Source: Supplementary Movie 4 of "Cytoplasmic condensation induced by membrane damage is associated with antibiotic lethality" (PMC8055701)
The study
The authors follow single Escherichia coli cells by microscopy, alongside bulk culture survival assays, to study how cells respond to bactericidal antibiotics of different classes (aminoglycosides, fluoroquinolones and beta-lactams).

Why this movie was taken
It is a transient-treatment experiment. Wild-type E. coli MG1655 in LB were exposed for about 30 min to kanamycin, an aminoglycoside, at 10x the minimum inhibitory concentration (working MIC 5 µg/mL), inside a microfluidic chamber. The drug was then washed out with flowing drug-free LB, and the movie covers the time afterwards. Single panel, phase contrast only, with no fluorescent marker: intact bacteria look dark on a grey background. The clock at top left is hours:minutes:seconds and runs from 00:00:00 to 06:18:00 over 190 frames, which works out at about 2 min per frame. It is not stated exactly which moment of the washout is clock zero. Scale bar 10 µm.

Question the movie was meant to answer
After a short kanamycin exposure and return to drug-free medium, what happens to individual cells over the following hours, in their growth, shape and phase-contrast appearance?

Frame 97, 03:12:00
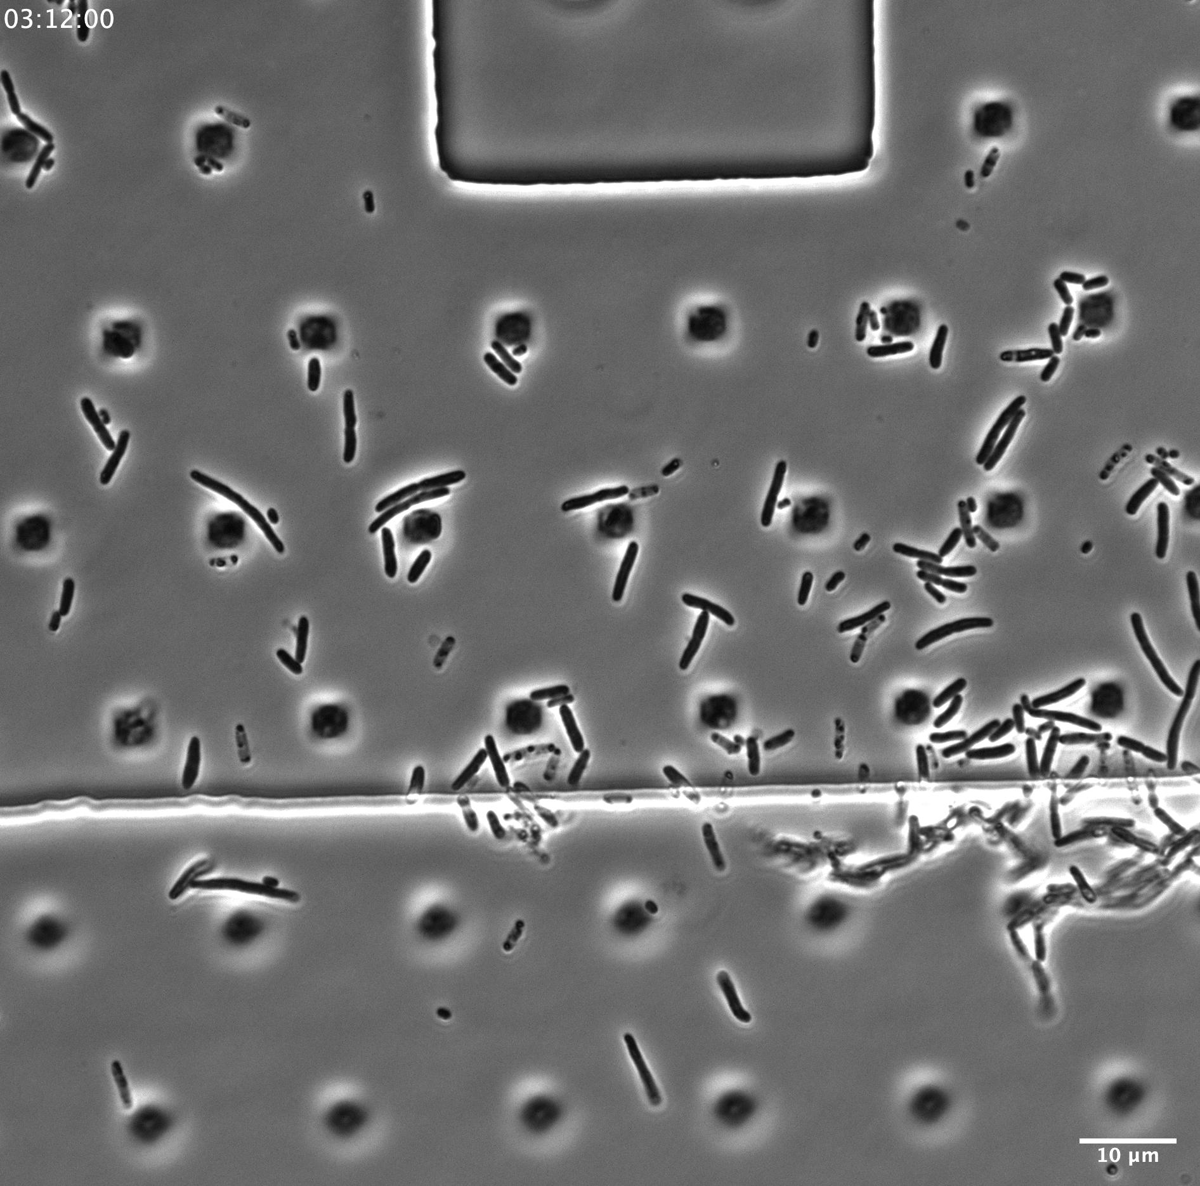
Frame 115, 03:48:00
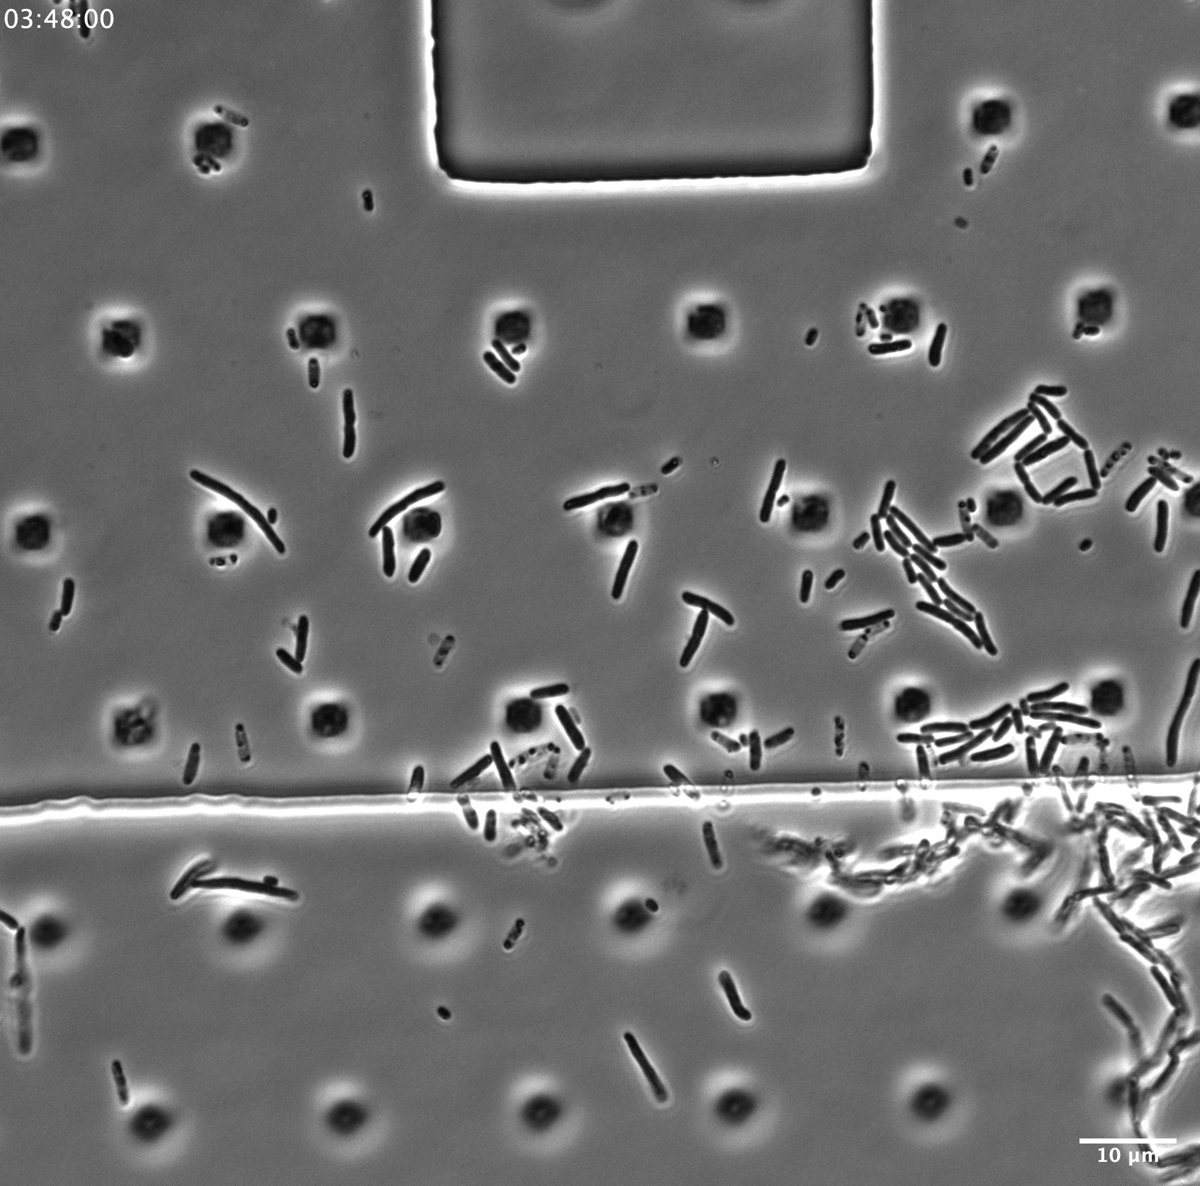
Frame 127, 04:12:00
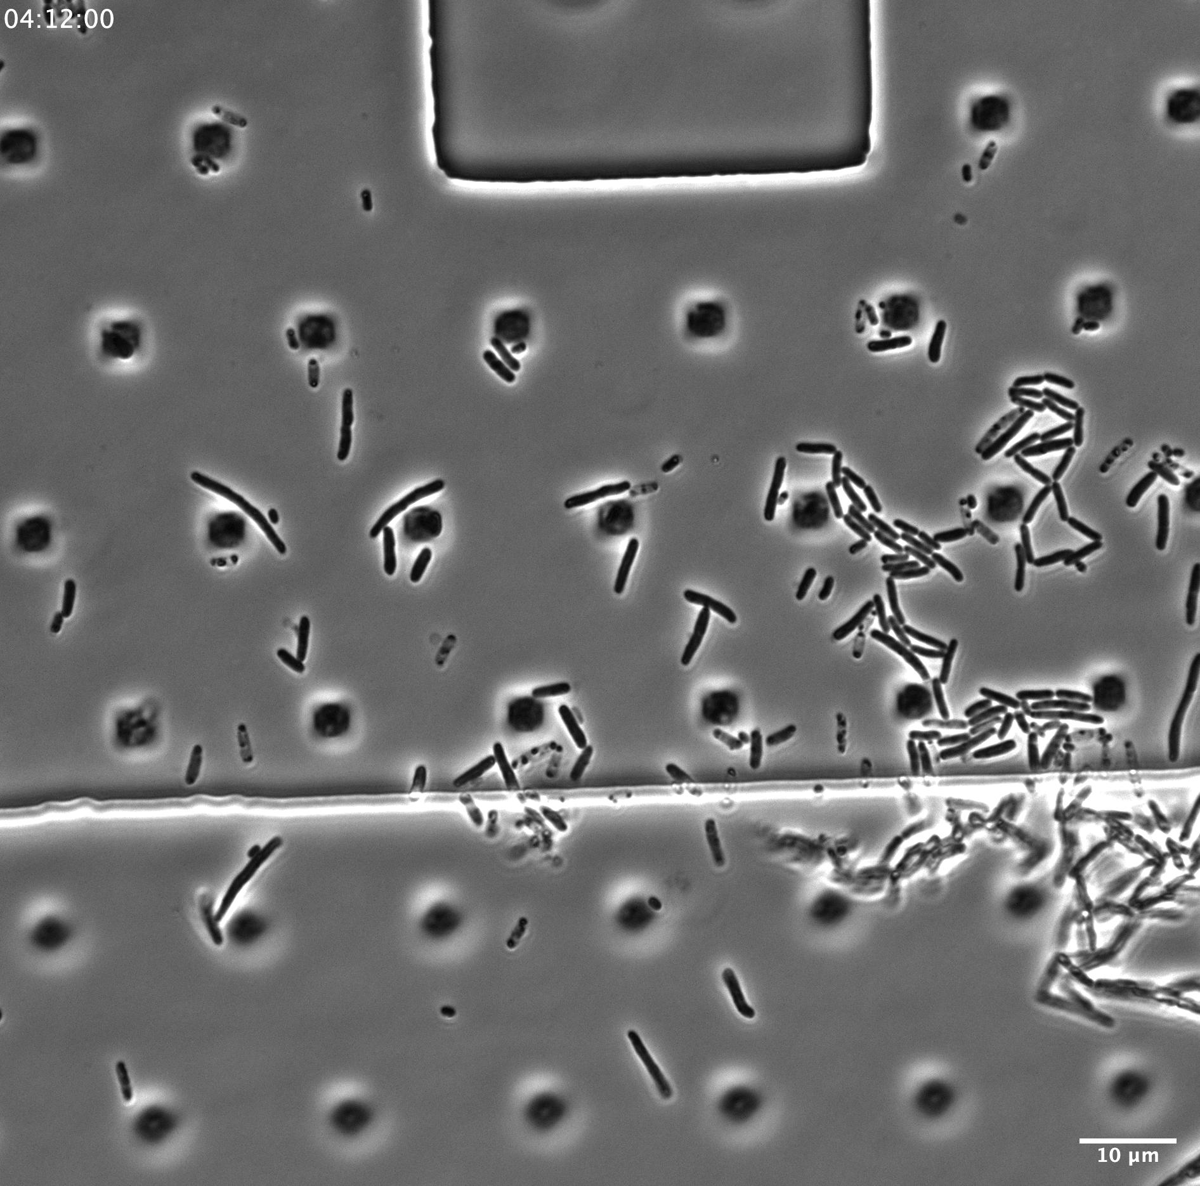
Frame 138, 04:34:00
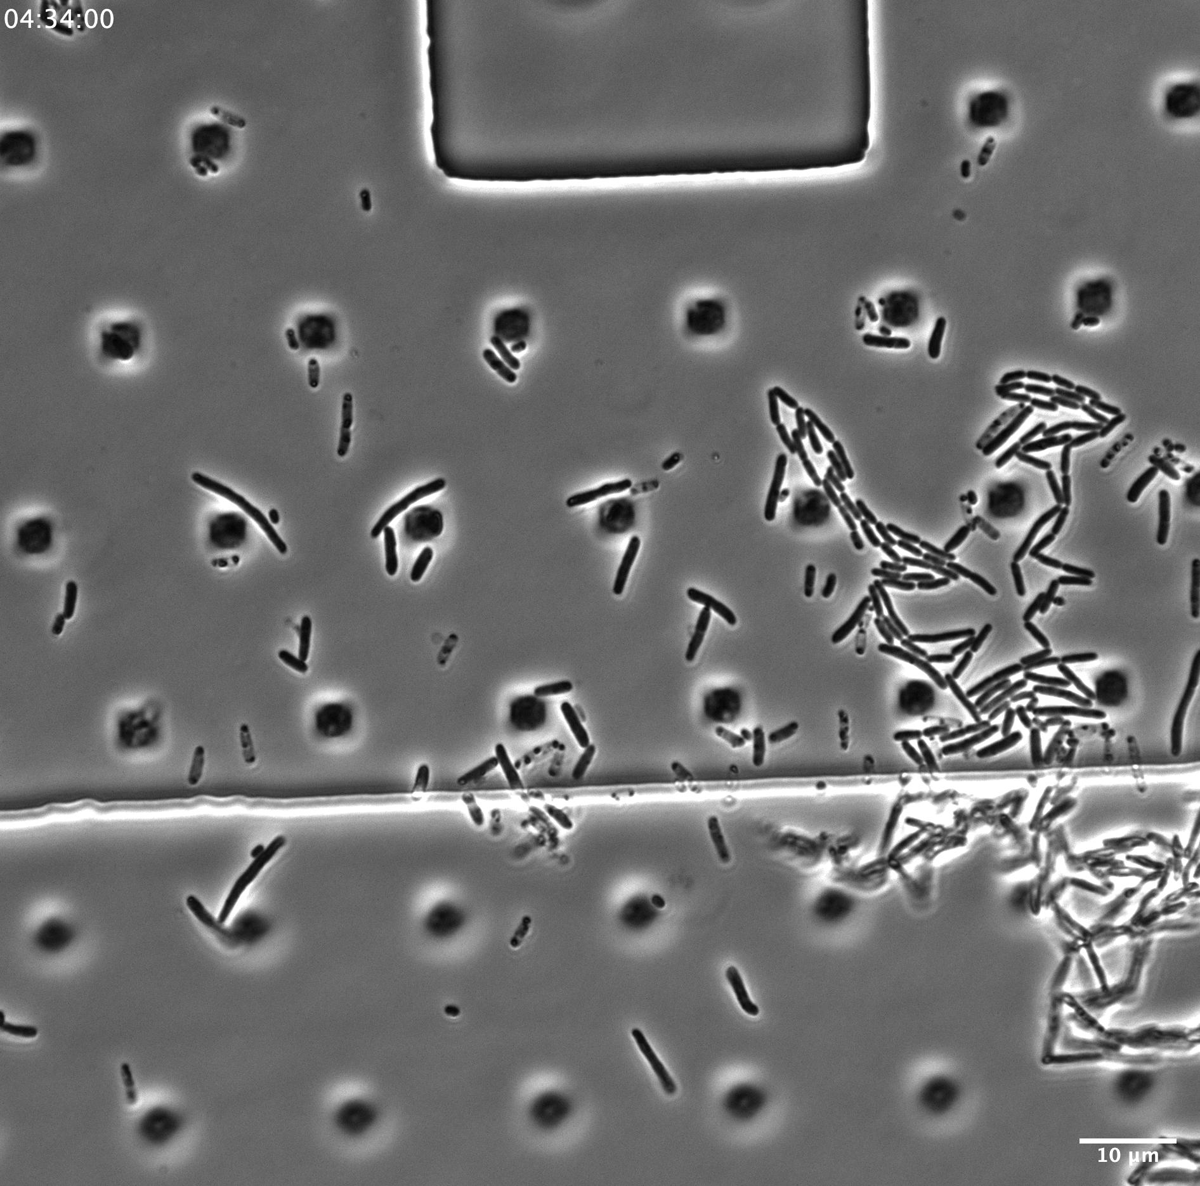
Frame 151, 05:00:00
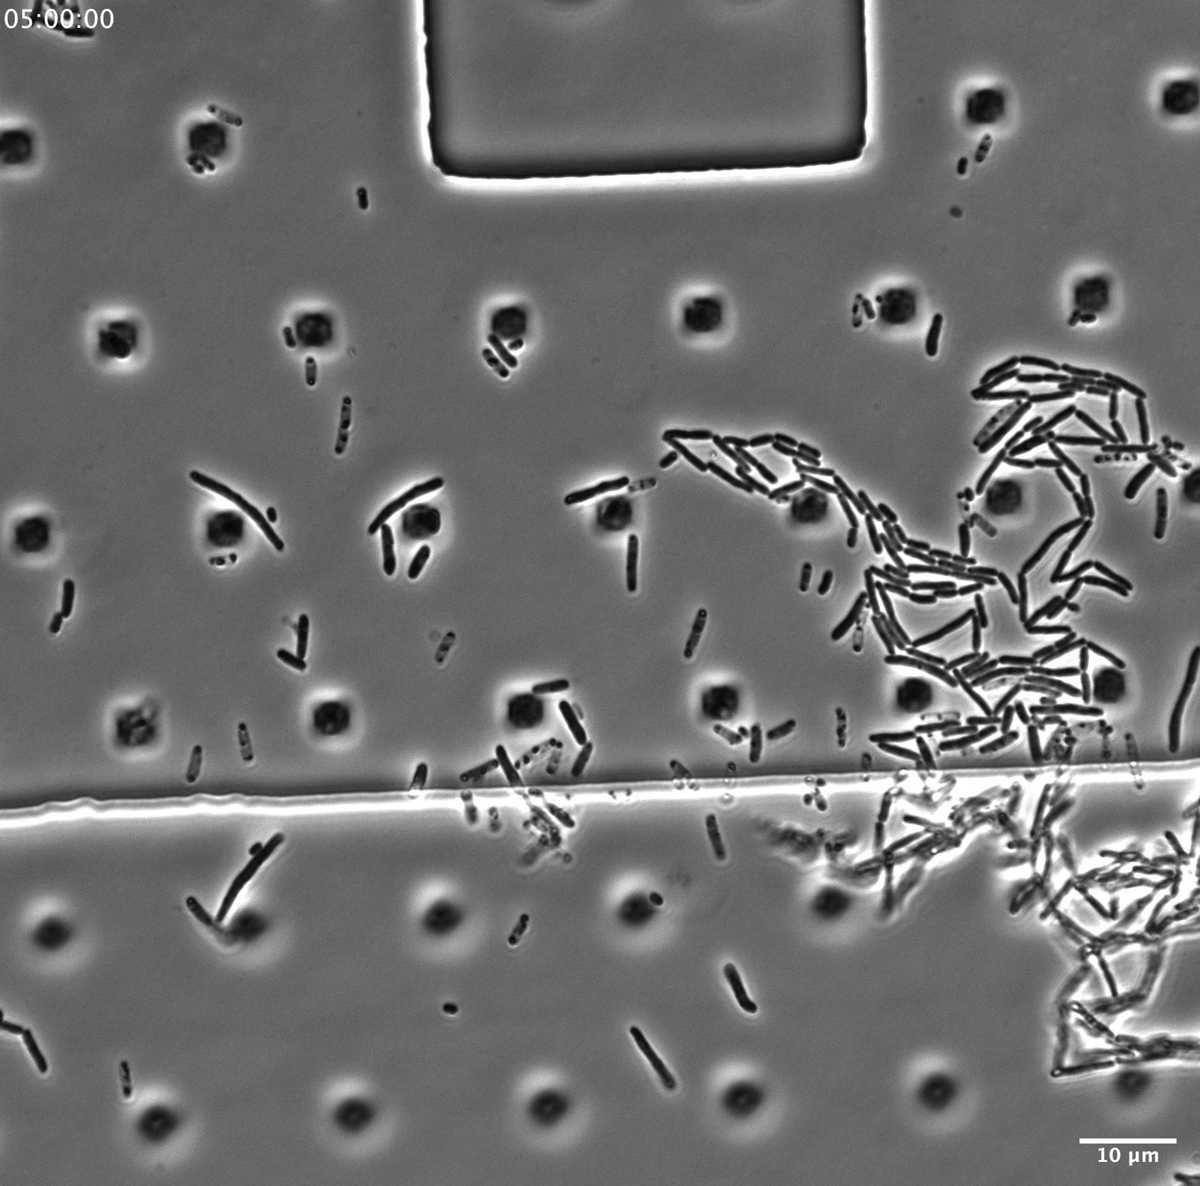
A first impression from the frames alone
A cell elongates vigorously, then loses its density while its end-to-end neighbour divides. Between 03:36 and 03:54 one rod lengthens from about 3.5 to 5.7 µm, then turns grey from about 04:04 at full length, while the touching rod does the same growth and divides. Wall synthesis at a near-normal rate was therefore not proof of escape. Resumed translation could itself be harmful if retained drug keeps ribosomes error-prone, because more mistranslated membrane protein would be made, and restored membrane potential could increase drug uptake. That mechanism is a guess. Unlike the failing arrested cells, this one is not noted to shorten before paling, so its breach may differ.

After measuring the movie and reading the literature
A regrowing bacterium fails just before dividing
Hours after a short kanamycin treatment was washed away, one E. coli cell grew about as fast as its sister for most of a cycle, then stopped, shrank and turned into a pale ghost just as it should have divided, while the sister divided and one of the sister's probable daughters later did the same.

What cannot be tested comes first. The movie has no permeability dye, no untreated growing control and no replicate, so it can show that a regrowing cell failed but not why. The claim rests on two cells among very roughly 100 regrown ones.

After the kanamycin pulse most cells in view never grow. Around 03:06-03:10 growing cells drift in from upstream and lodge by a post; their own exposure was not filmed. One divides around frames 101-104 into two end-to-end sisters. These are the rods the first reader described, and they are true sisters.

Both grow fast. The doomed sister lengthens from 3.2 to 5.9 µm at 1.43 per hour, the other from 3.2 to 6.3 µm at 1.49 per hour. The paper's recovering kanamycin cells have a median near 1.35 (Fig. 3g). So elongation gave no warning.

The doomed cell stops for about 4 min, shortens by 20% in 12 min, and pales from the half away from its sister. It leaves a ghost with dark poles and a mid-cell band, probably an unfinished septum (inference). The first reader's 'full length' is therefore wrong: it shrank, much as the paper measures when kanamycin cells condense (Supplementary Fig. 9b), though it skipped the usual long condensed stage. Focus and background are stable.

The sister divides. Its probable inner daughter grows to about 5.7 µm, pales at frames 140-146 and becomes a ghost too. That kinship passes through one reshuffle of the cluster, and the two victims had neighbouring positions, so inheritance cannot be separated from contact.

Several results weaken a kanamycin reading. The whole field stops growing around 05:10, and about five more regrown cells then fail, so chamber conditions worsened. Movie 6 shows no such ghosts in sampled frames, but its glutathione raises the kanamycin MIC above 50 µg/mL, so it is only a loose control. A reviewer even suspected lysis in untreated cells of similar look; the authors disagreed, citing dye exclusion.

The paper says dividing cells recover and appear to proliferate, and plots summed progeny length, which could hide such a death. I found no mention of it in what I opened. The nearest published case is persisters that regrow and then fail, or split into healthy and nonviable daughters, after beta-lactams and quinolones (PMC10090945); lineage-linked delayed death is known under low streptomycin (PMC3527273). What remains is a small, clean example after aminoglycoside washout: normal elongation was not proof of escape for this cell.

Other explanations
1. Local or chamber stress, such as contact with dying cells, uneven medium or residual drug (about 25%). For: dark area levels off near frames 155-160 and then falls (34,210 at 155; 34,912 at 170; 33,339 at 190), and about 5 regrown cells fail by frame 190; B may already have grown slower than D and S (1.19 versus 1.43 and 1.49/h). Against: dark area was still rising when D and B failed (24,136 at 120; 32,640 at 145).
2. Sporadic death unrelated to the drug (about 20%). For: 2 events among many dividing cells; a reviewer thought some untreated cells in Fig. 1a looked lysed with dark poles or septum, much like D's ghost. Against: the authors answer that this was cell lift-off or optics and that such cells excluded SYTOX Blue, and I saw no clear ghost in the published untreated panels.
3. Mechanical damage from chain bending, flow or the post (about 5%). For: the chain swings at frames 105-106 and another cell presses on D near 120-126. Against: D grows normally for 30 min after the swing and pales from the far half.
4. Sliding, focus change, or lift-off from the glass: excluded (under 2%) by the lineage, stable focus, shortening, and a ghost that stays for two hours.
5. Mistranslated membrane protein or renewed drug uptake (first reader): a sub-case of the best explanation; nothing here tests it.

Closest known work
PMC10090945 (Fang and Allison 2023; opened, passages), nearest. Same: after drug removal some E. coli cells resume growth, stop and suddenly lose density ('failed persisters', about 2% after ampicillin, 16% after a quinolone), and others give healthy plus nonviable daughters. Differs: beta-lactam and quinolone persisters; failed cells do not divide first; damaged cells are misshapen or slow. Left as new: an aminoglycoside case in which the cell came from a division, looked normal and grew like its sister.
PMC3527273 (Ni et al. 2012; opened, passages). Same: aminoglycoside (streptomycin), sister sub-lineages diverge, commitment to death up to three generations ahead, death as growth arrest and phase-contrast loss. Differs: continuous low dose; death-prone cells grow slowly with inclusion bodies; wash-and-recover variability is only data not shown.
PMC7406350 (Bruni and Kralj 2020; opened, passages). Same: kanamycin then removal, 35 of 1727 cells regrow; restored voltage can kill drug-loaded cells. Differs: no later death of regrown cells in the passages read.
PMC7987974 and PMC12074638: search abstracts only.

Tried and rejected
Sliding cells: rejected by the mother's division.
Focus or drift: rejected.
'No shortening': rejected by length traces.
Slow growth of D as a warning: not seen, 1.43 versus 1.49/h.
The late failures (about 5 by frame 190) as repeats: not counted, since field growth had stopped.
Death rate per generation: attempted, but segmentation merges touching cells and miscounts, so only an eye estimate is given.
A spotted, condensed cell near (1045, 380) at frame 106 arrived with another growing chain; its earlier growth is unknown, so not counted.
Straight-strip grey at frames 115-117 is unreliable for curved D.
Movie 6 as a kanamycin control: downgraded after the glutathione MIC shift was found.

